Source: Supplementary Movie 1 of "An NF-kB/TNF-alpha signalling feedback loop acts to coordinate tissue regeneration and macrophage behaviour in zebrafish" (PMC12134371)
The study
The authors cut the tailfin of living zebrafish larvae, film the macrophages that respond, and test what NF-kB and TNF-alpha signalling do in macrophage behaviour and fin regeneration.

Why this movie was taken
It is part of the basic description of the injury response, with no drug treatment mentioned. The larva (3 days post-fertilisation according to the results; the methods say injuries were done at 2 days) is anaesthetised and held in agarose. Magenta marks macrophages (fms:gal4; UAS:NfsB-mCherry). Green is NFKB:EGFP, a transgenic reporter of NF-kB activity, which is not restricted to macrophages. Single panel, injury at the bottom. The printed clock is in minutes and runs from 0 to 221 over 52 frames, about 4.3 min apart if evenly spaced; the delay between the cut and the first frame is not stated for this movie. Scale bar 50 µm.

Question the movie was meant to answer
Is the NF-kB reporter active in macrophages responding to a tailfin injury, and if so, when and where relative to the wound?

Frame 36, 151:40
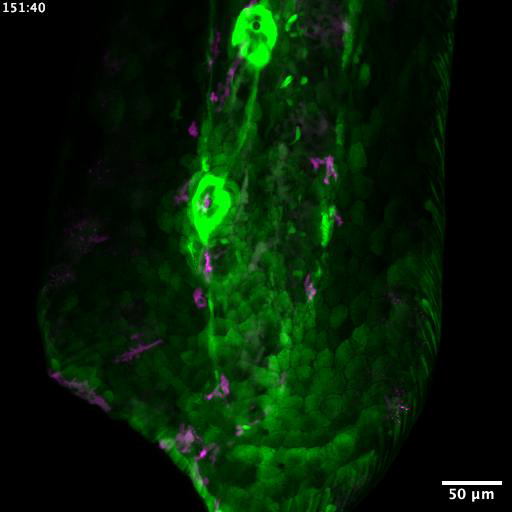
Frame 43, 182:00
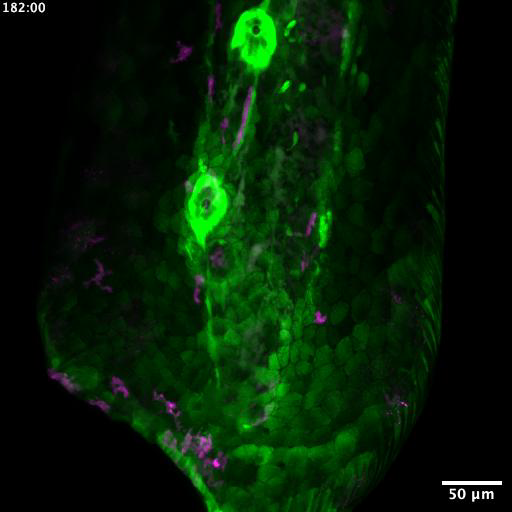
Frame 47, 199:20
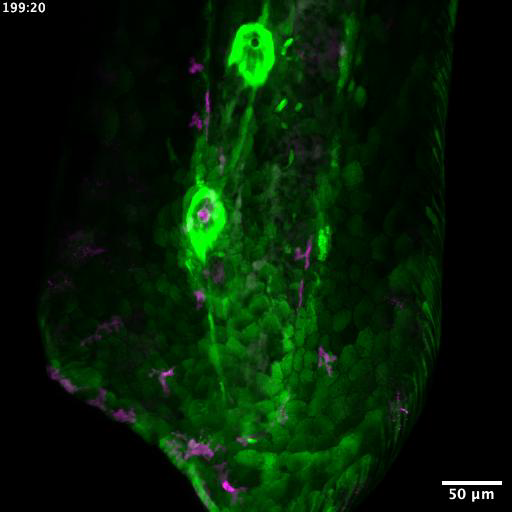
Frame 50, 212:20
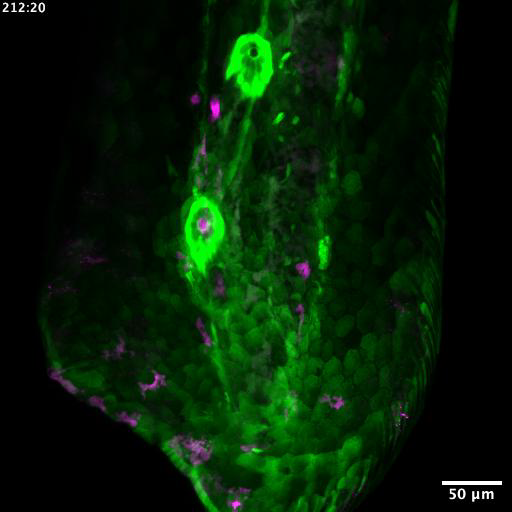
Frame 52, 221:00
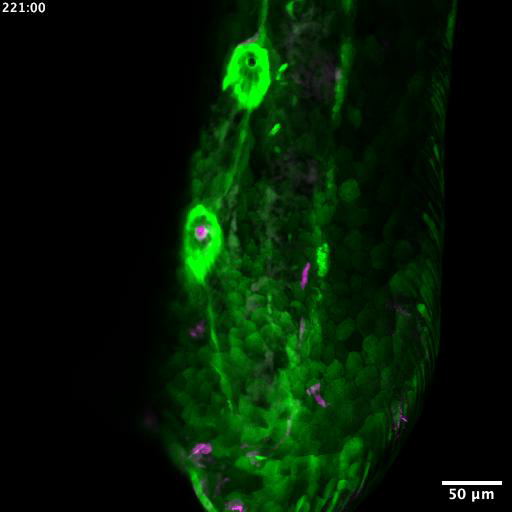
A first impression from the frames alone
One macrophage may move from one neuromast to the next along the connecting strand, then settle in the second organ's centre. At 173:20 a pale streak crosses the distal end of the upper neuromast. At 182:00 a long, thin mCherry-positive macrophage lies along the strand just below that organ. At 186:20 its tip touches the lower neuromast. By 195:00 the strand is free of mCherry, and the lower organ's centre holds a compact mCherry body that rounds up, moves with the organ and is still there at 221:00. The notes cover the strand run and the entry but not a possible origin in the upper neuromast. In other work macrophages enter neuromasts to clear hair cells and crawl on interneuromast cells. My inference is that the lateral line could be a patrol circuit that competes with the fin wound for macrophages. The weak points are the single pale frame at the upper organ and the roughly 8 min before the next frame shown here.

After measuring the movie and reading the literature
Macrophage crawls from one sense organ to another
In one fish larva with a cut tail, one immune cell left a small skin sense organ, slid as a 60 µm rod along the thin strand leading to the next organ, and reached that second organ, where a bright round body, probably the same cell, then stayed in the middle until the film ended.

Neuromasts are small sense organs in fish skin, joined by a thin strand of interneuromast cells and nerve. Here the NF-kB reporter lights up two bodies with neuromast shape and the strand between them. Depth, hair cells, single-cell identity and an uncut control could not be tested, so why the macrophage moved is unknown.

What is seen is one complete run in one larva. A macrophage enters the upper organ from its upper left at frames 36-38 and spreads over its centre. In frame 42 it is half in the organ and half on the strand; in frame 43 it is a rod 60 µm long lying on the strand. Red pixels in the upper organ fall 291, 172, 3 as those on the strand rise 34, 212, 326. It moved about 49 µm in one 4.3 min interval. Green bleed-through is excluded, since the same saturated organ is then almost free of red. In frame 45 its tip reaches the centre of the lower organ, and by frame 46 the strand is mostly clear.

The ending is less sure. A bright spot appears at the arriving tip and becomes a compact central body that lasts to the end. But a border macrophage had entered the same organ minutes before, and another had sat in its centre at frames 33-39. The body is brighter than the border cell was, yet brightness changes of that size occurred in 57 of 392 three-step comparisons. I put the arriving cell as the body at 65-70%. Inside versus above or below stays open in a flat image.

A patrol circuit is not supported. Of two clear departures from the upper organ, one took the strand and one another path. The lower organ was also visited from the axis border. The running cell did not visibly arrive along the upstream strand. Another cell was on that strand at frame 51 and at the organ's edge at 52, so strand contact recurs, without a second full run. None of three other movies marks both organs and the strand.

The source paper does not mention neuromasts; six figures were opened, and two show bright bodies without naming them (text in 9, 14, 31). The nearest paper, PMC9285731, shows macrophages crawling on interneuromast cells and patrolling the lateral line after neuromast ablation. PMC7820375 reports macrophages beside uninjured neuromasts and entering damaged ones. What remains new is one directly seen passage between two unablated organs. I score it as a clear but single new case of a known behaviour.

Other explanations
(a) The strand cell came from the axis border: excluded by frame 42, where it is half in the organ. About 3%. (b) The 173:20 streak is bleed-through: the same saturated organ has 0-3 red pixels in 43-52. About 1%. (c) The central body is the border cell, the earlier occupant, or a mix: for, both were in the organ and a 1.5-fold brightness change is not rare (57 of 392); against, the spot starts at the arriving tip, and the earlier occupant had faded to peak 44 by frame 40. About 30-35%. (d) The body is over or under the neuromast: undecidable without z. About 40%. (e) The strand is only a track pointing to the wound: for, the run goes tailwards; against, it ended at an organ and not at the cut. About 40%. (f) The visit answers hair-cell death or damage from cutting, mounting or light: entry is documented after hair-cell injury, no label here. About 30%. (e) and (f) can both hold. (g) Chance overlap of one of several cells moving along the axis with the strand: 1 run, and neither the movement nor the route choice was tested against chance. About 25% that the strand does not guide it.

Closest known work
PMC9285731 (opened), nearest: with z-stacks every 5 min over neuromasts L3-L5 it tracks macrophages that touch the lateral line after drug ablation of a neuromast, calls them staying, patrolling or passing quickly, and shows them lying on interneuromast cells. It also removes L6-8 by tail amputation. Same: crawling on the strand, patrolling. Differs: neuromasts ablated; the passages I read do not describe one cell leaving one unablated organ and reaching the next, but its tracks and videos, which I did not see, may contain such cells. PMC7820375 (opened): 1-2 macrophages near uninjured neuromasts, entry within 20 min of neomycin; no travel between organs in the passages read. PMC5848073 (abstract only): infected macrophages patrol axons in larvae; no neuromasts. Left as new: one directly seen passage between two unablated neuromasts.

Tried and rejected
Bleed-through, repeated frames, bleaching: rejected. Drift with the organ as proof of depth: dropped, the whole tail drifts. Red-sum constancy as proof of identity: downgraded, 74 of 500 stretches match it. Red-sum excess of the central body over the border cell: downgraded, 57 of 392 blobs change as much in three steps (blobs linked automatically, merging and splitting inflate this). Arrival of this cell along the upstream strand: not supported, no strand red in frames 36-38. Closed circuit: not supported; the earlier cell (frames 26-36) put a process toward the strand in frame 27, drew back and left by a path to the left. The strand count in frames 2-6 is from a macrophage passing the corridor's lower end and is not counted as a run. Competition with the wound: no test possible here.

